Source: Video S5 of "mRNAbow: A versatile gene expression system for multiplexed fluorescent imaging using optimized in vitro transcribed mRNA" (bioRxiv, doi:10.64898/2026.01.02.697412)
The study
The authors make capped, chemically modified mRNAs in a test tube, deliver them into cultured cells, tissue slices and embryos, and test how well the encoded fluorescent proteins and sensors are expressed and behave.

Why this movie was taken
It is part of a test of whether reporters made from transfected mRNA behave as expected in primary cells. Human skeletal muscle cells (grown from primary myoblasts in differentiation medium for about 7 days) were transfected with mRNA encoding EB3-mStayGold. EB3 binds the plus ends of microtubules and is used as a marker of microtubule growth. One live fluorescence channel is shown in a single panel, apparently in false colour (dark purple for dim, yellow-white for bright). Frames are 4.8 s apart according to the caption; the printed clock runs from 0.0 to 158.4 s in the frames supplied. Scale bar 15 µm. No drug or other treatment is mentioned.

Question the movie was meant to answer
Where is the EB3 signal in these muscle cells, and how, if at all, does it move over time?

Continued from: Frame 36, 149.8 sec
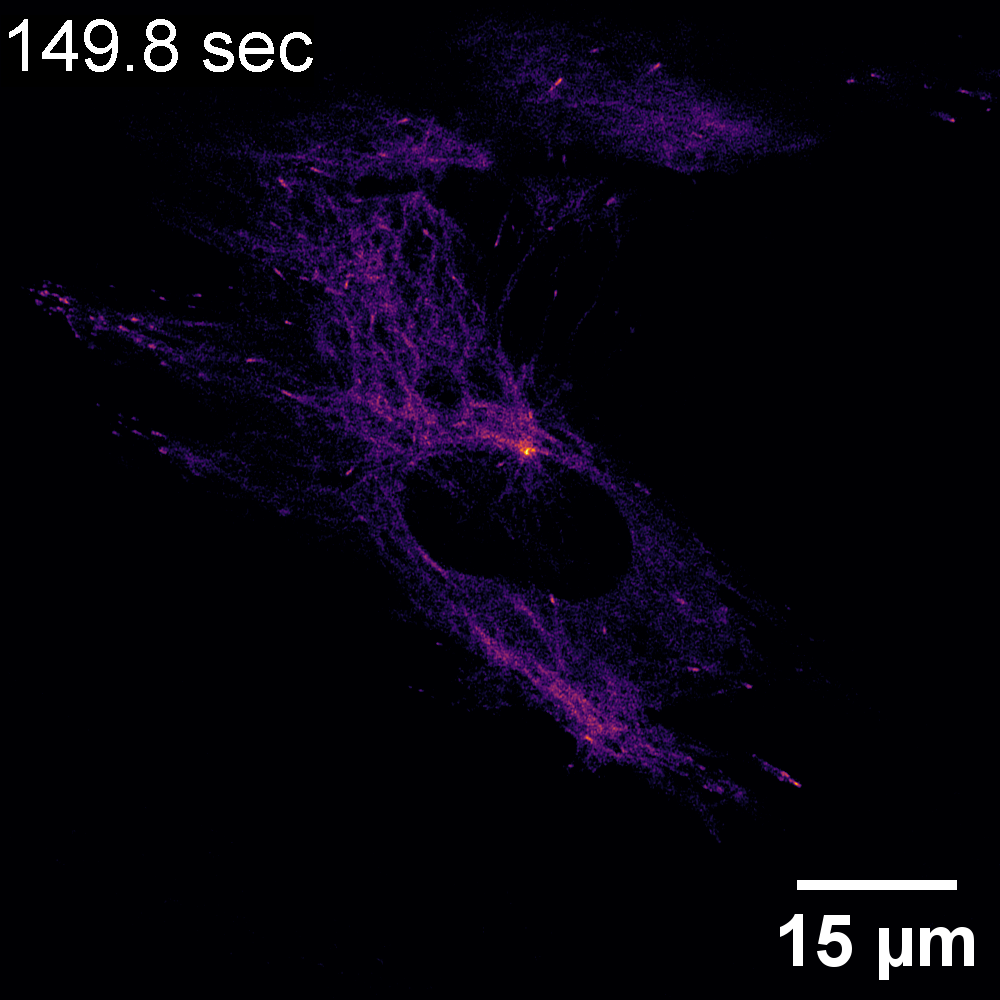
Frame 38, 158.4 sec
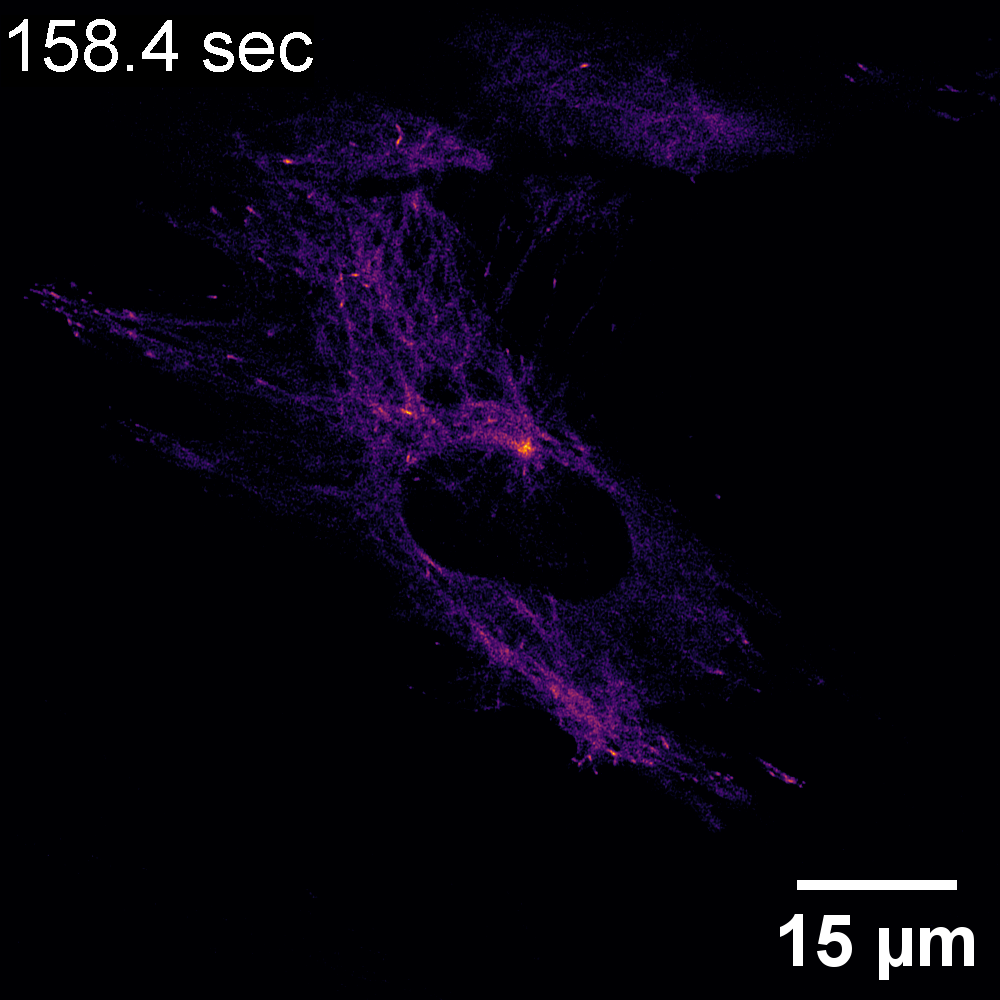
The cell ends the recording with its microtubules still growing at about the earlier pace. In the band above the lamella, one EB3 comet advances toward the outer margin, about 2.7 µm in 8.6 s. Another covers a similar distance outward in the long process, while a comet in the adjacent cell follows a gently curved path for about 3 µm. All average 0.3–0.4 µm/s, or about 10% less if the caption's frame spacing is correct. Near the lamella's side margin, two comets also move outward side by side over the last 4.3 s.

Ends of growth remain local. The lower tapered process loses most of its comets, whereas short EB3 streaks fan out at the margin beyond the nucleus, probably several plus ends arriving there together. A newly curved streak in the upper band suggests a tip bending as it grows.

The focus persists, while the lattice keeps only part of its starting layout, so growth and loss have visibly rearranged the array within about 2.6 min. The mRNA-made EB3 behaves as a plus-end marker, though some also labels lattice.

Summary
The muscle cell translates the delivered mRNA into EB3-mStayGold, which is known to bind the GTP-like cap of growing microtubules and exchange there within seconds. A comet therefore marks growth and fades when growth stops or the tip leaves focus. From 0 s, microtubules radiated from a bright focus against the nucleus, probably the centrosome, over a faintly labelled lattice. By 21.4 s, comets were advancing outward at about 0.3 µm/s, and by 42.8 s some had reached the cell edge and vanished. By 64.2 s, several comets in the upper lamella had run inward, so the array is not purely radial. Between 77.0 and 107.0 s, a comet rounded the lamella's upper corner and ran on along the edge. Growth also varied locally: the flank beyond the nucleus had few comets at 107.0 s but regained them by 128.4 s. Speeds stayed near 0.3 µm/s until 158.4 s, and the focus and the EB3-rich tips of the longest processes persisted. The lattice was partly rearranged. Overall signal fell smoothly by about 56%, probably mostly through bleaching, so late comet counts are less reliable.

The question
EB3 is concentrated in short comets throughout the cytoplasm and in process tips, and at the juxtanuclear focus. Weaker EB3 lies along the lattice and in the cytosol, and the nucleus excludes it. Comets move along microtubule paths at a median of 0.32 µm/s by the printed clock (middle half 0.28–0.35), or about 10% slower by the caption, without slowing over the recording. About four in five of the runs followed for at least 17 s lead away from the focus; the rest run inward or along edges. Shuffling the frame order leaves under a tenth as many such runs, so the motion is real. The speed matches EB3 comets in HT1080 cells (0.33 µm/s, PMC8606533) and is about twice the growth rate reported for C2C12 muscle cells (0.17 µm/s, PMC1971230). The movie answers clearly where EB3 is and that it moves like a plus-end marker. It answers only partly for polarity, because comets were linked across 4.3 s gaps in one plane, and it has no untransfected or drug control.

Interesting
1. Some comets grow toward the nucleus. Non-centrosomal nucleation, perhaps at Golgi membranes, or microtubules bending back at the edge could explain this. The inward motion is fairly certain, and one tip visibly bends at the lamella's corner; the origin of the others is not known. Cold or nocodazole washout with markers for γ-tubulin, pericentrin and Golgi would show where regrowth starts.

2. Some tips stop at the edge while others turn and keep growing along it. In C2C12 muscle cells most microtubules stop and are captured at the cortex, about a fifth overgrow, and EB3 loss raises that to nine in ten; CLASP binding to EB3 seemed to matter little for fusion (PMC1971230). Added EB3 could itself shift this balance, which is a guess. Comparing tubulin-labelled cells at several EB3 mRNA doses, with paxillin to mark adhesions, would test it.

3. This cell keeps a centrosome-like focus and shows one nucleus after about seven days in differentiation medium, whereas myotubes usually nucleate microtubules at the nuclear envelope (PMC5640514). It may be an unfused reserve cell, a class that held 38% of nuclei in one human culture after two days (PMC5471254), or another cell type. I am moderately confident that it is not a mature myotube. Staining for myosin heavy chain, myogenin, desmin, PAX7 and pericentrin would decide.

